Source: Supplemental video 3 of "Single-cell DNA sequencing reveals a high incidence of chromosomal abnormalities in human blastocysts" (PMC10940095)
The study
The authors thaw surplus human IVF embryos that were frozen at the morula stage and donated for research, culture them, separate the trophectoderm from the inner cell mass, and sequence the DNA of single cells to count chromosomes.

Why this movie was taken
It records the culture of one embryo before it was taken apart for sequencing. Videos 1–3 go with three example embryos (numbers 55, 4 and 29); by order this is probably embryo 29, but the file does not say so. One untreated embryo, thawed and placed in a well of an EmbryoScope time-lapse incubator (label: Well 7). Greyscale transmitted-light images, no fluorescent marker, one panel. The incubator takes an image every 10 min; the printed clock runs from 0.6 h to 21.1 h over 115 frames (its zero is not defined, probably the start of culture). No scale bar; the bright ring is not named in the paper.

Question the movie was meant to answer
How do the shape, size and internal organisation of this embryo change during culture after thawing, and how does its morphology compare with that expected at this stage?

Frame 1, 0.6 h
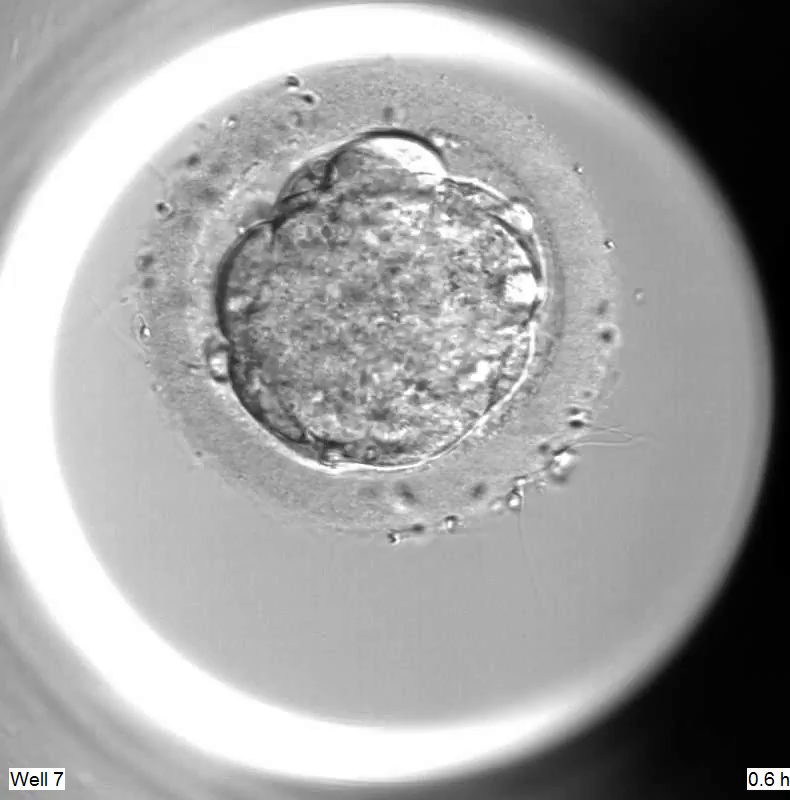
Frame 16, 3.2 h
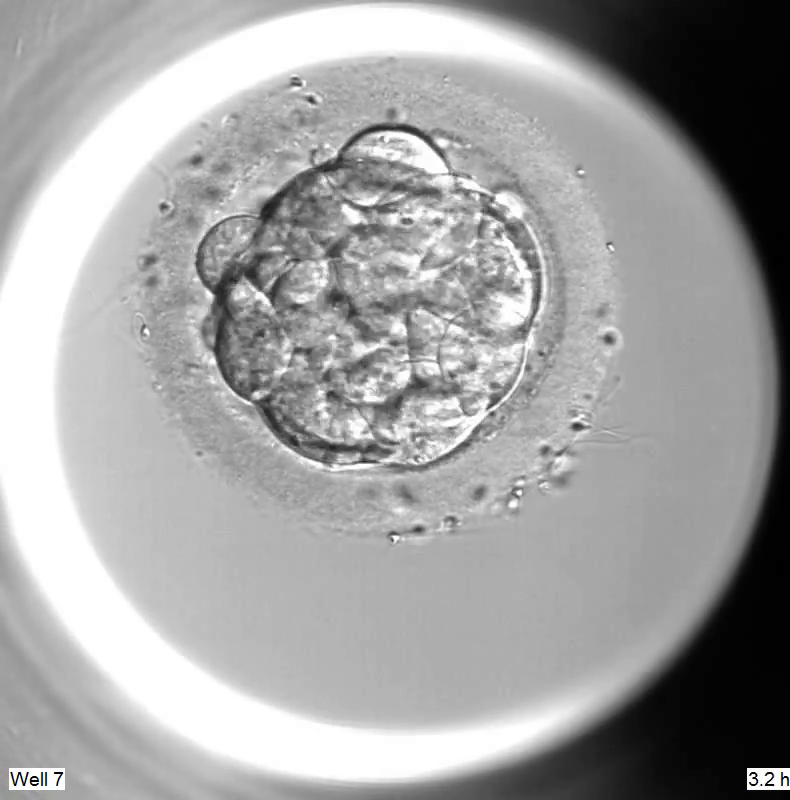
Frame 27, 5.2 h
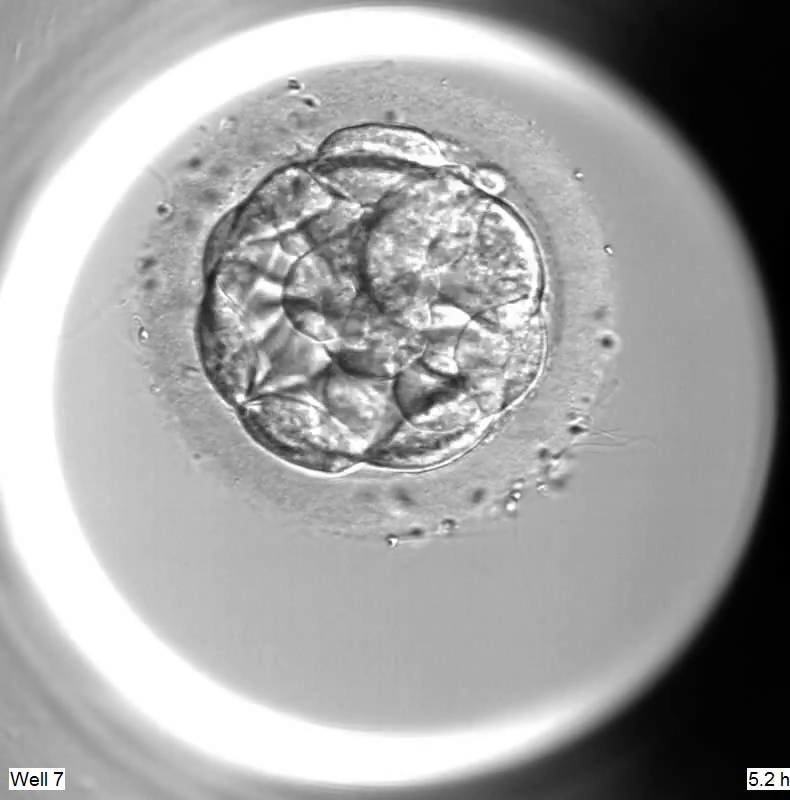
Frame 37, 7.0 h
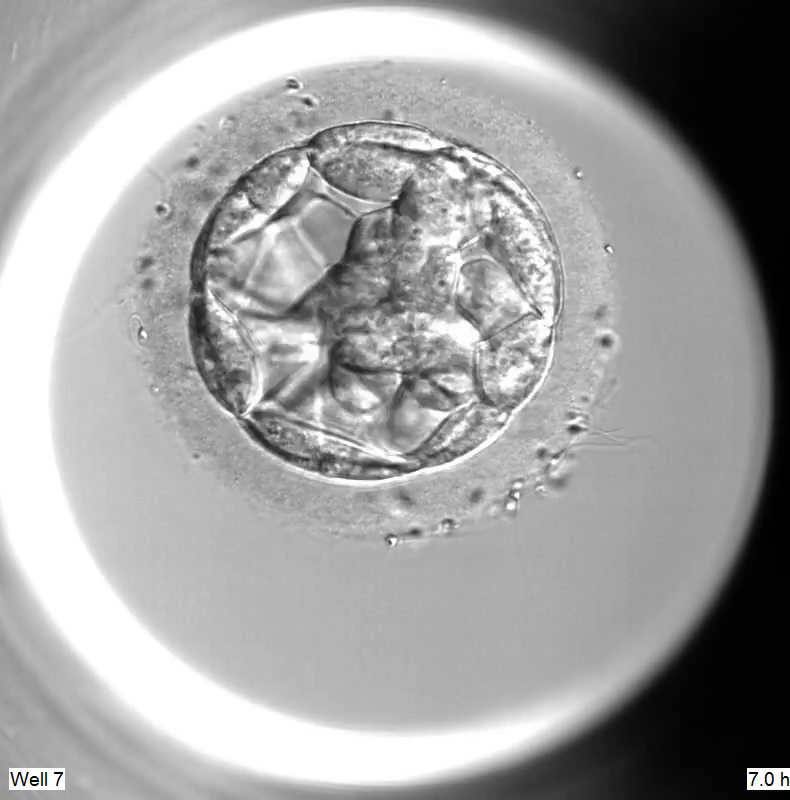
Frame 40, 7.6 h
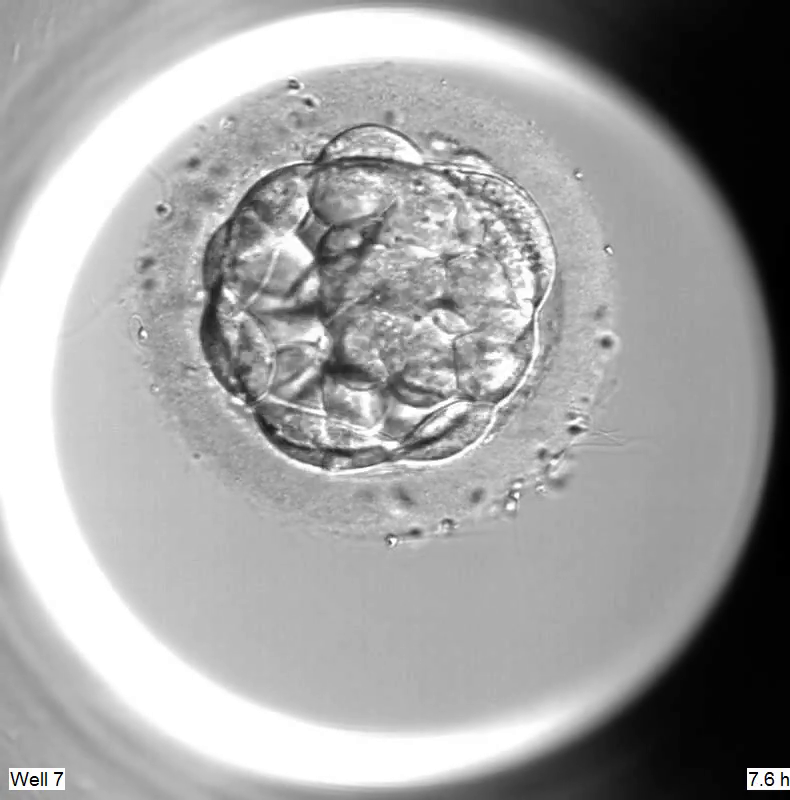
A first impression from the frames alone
A cell or body at one pole reappears outside the epithelium each time the embryo loses fluid. Seen: a clear dome at one pole (0.6-4.5 h) flattens during filling, rises again at 7.6 h, shows as a thin crescent at 12.8 h, separates as a lens from 17.7 h, and at 18.4-18.6 h is a granular cap clearly outside the retracted wall, flanked by clear blebs. Refilling presses it flat again. Inference: collapse may act as a natural test of integration, showing a cell that only appears to belong to the wall when the embryo is full. This matters here because excluded cells are a proposed route for removing abnormal cells, and such a cell could be collected with the trophectoderm and counted as part of it. Caveat: it was lost from view between episodes and changed from clear to granular, so it may be more than one cell or partly a bleb.

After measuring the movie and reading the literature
Bulges at one pole when an embryo shrinks
When this early human embryo loses fluid, one pole bulges outward; of four such bulges, one is clearly an ordinary wall cell, two probably are, and the last may be a cell pushed out of the wall, so there is no good evidence for a single hidden outside cell.

The tests that would settle this cannot be run on the movie: focal stacks, junction staining, and sequencing of the cap. What follows is outline and position in one focal plane.

A blastocyst is a hollow ball whose outer epithelium, the trophectoderm, is pressed against a shell, the zona, by fluid. When fluid is lost, the ball shrinks away. The first reader saw something bulge at one pole each time and proposed a cell lying outside the wall, hidden when the embryo is full.

The bulges are real, four of four. A dome 42-43 px high flattens to 21 px as the cavity fills, rises to 36 px at a small shrinkage near 7.6 h and subsides again. A crescent appears at 12.8 h and a granular cap with blebs at 18.4 h. Outline area fell by about 5, 12 and 18% at the three shrinkages.

A single hidden body is unlikely. The 12.8 h crescent is the outer edge of a rounded wall cell that had touched the zona just before. For the domes, the line beneath fades from contrast 54 to about 10 over frames 40-50 while rising towards an almost fixed outer edge, and the borders of the cell below run to the dome's feet. That suggests a wall cell's free surface.

Some measurements go the other way. The cell below gains only about half of the section the dome loses, and not steadily; cap volume is nearly constant over frames 12-31 and 38-40; and at frames 39-41 the line looks continuous, as it would under a separate body. My test for an extra layer failed. I therefore put the wall-cell account at about 65% for the domes, against about 90% for the crescent.

Video 1 shows a similar dome that thins and rises again as that embryo shrinks: 1 of 2 other movies. It is by order embryo 55, but only 10 of its cells, three from the trophectoderm, were karyotyped, so nothing follows about chromosome errors. Video 2 shows outside bodies lost from view on filling, with no full collapse to test their return.

The 18.4 h event stays open. A thin wall cell lifts as a lens; after an abrupt step a cap sits above a closed-looking wall, then lies flat by frames 107-115. Attached bulge, transient expulsion or a hidden body all remain.

The source passages, Figure 1 and the supplement report none of this. Concealment by expansion in cattle and expelled abnormal human cells are known. What remains is one embryo's description and one event worth focal stacks.

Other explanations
For profiles 1-2 (wall cell 65%):
R1, one persistent excluded cell seen at all four profiles: about 10%. For: same pole; continuous line at frames 39-41; constant cap volume at frames 12-31. Against: profile 3 is a wall cell, no extra layer seen at frames 50-68, texture differs.
R2, a different excluded cell or fragment squeezed thin when full: about 20%. For: bodies flattened outside the wall in Video 2; bovine fragments hidden by expansion; incomplete balance of dome and cell. Against: fading line; borders that reach the dome's feet.
R3, bleb or fluid pocket only: about 5%. The dome contains texture at frames 16-37. Clear spheres at frames 100-102 are probably blebs.

For profile 4: hidden outside body coming into view, about 25%; other, including a different focal level, about 15%. A dying or dividing wall cell could underlie the 20% pushed-out case; blebs and granularity fit, return to a flat outline does not show survival.

Artefact: no duplicate frames. Frame-difference jumps at 38-39, 68, 95 and 99 coincide with shrinkage. Jumps at 87 and 89 were not explained. Neighbours at another depth may project a false line under the dome; they cannot make the dome.

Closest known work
Nearest, PMC7813684 (opened, passages): expansion presses cells and fragments against the bovine zona so they cannot be seen; over 42% of expanded blastocysts had them once the zona was removed. Same: a full embryo hides outside material. Differs: bovine, mechanical removal, no natural collapse.

PMC7539487 (opened, passages): 112 of 175 human blastocysts in EmbryoScope films expelled cells or fragments; debris often differed in chromosomes. Differs: no link to collapse in the passages read.

PMC10310642 (opened, passages): 18 of 21 groups of expelled cells abnormal. No collapse test found.

PMC6993169 and PMC10546075 (not opened, openings only): spontaneous collapse is known and linked to poorer outcome.

Left as new: only a description, in 1 embryo with a partial repeat in 1 other, of polar bulges rising with shrinkage, and 1 possible transient expulsion.

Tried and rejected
A radial minimum-cost contour failed at the pole because the embryo exceeded the search radius; discarded. A circle-fit test for an extra outer layer by sector gave inconsistent fits; discarded, so absence of a layer at frames 50-68 rests on inspection. Balance of dome against the cell below came out only about half matched. Dome landmarks were read by eye once, with no repeat reading. I first took Video 1 as evidence that the behaviour is independent of chromosome errors; withdrawn, because embryo identity is by order and only 10 of 37 cells, 3 of them trophectoderm, were karyotyped. Seven searches found no description of the cycle; they cover titles and abstracts only.

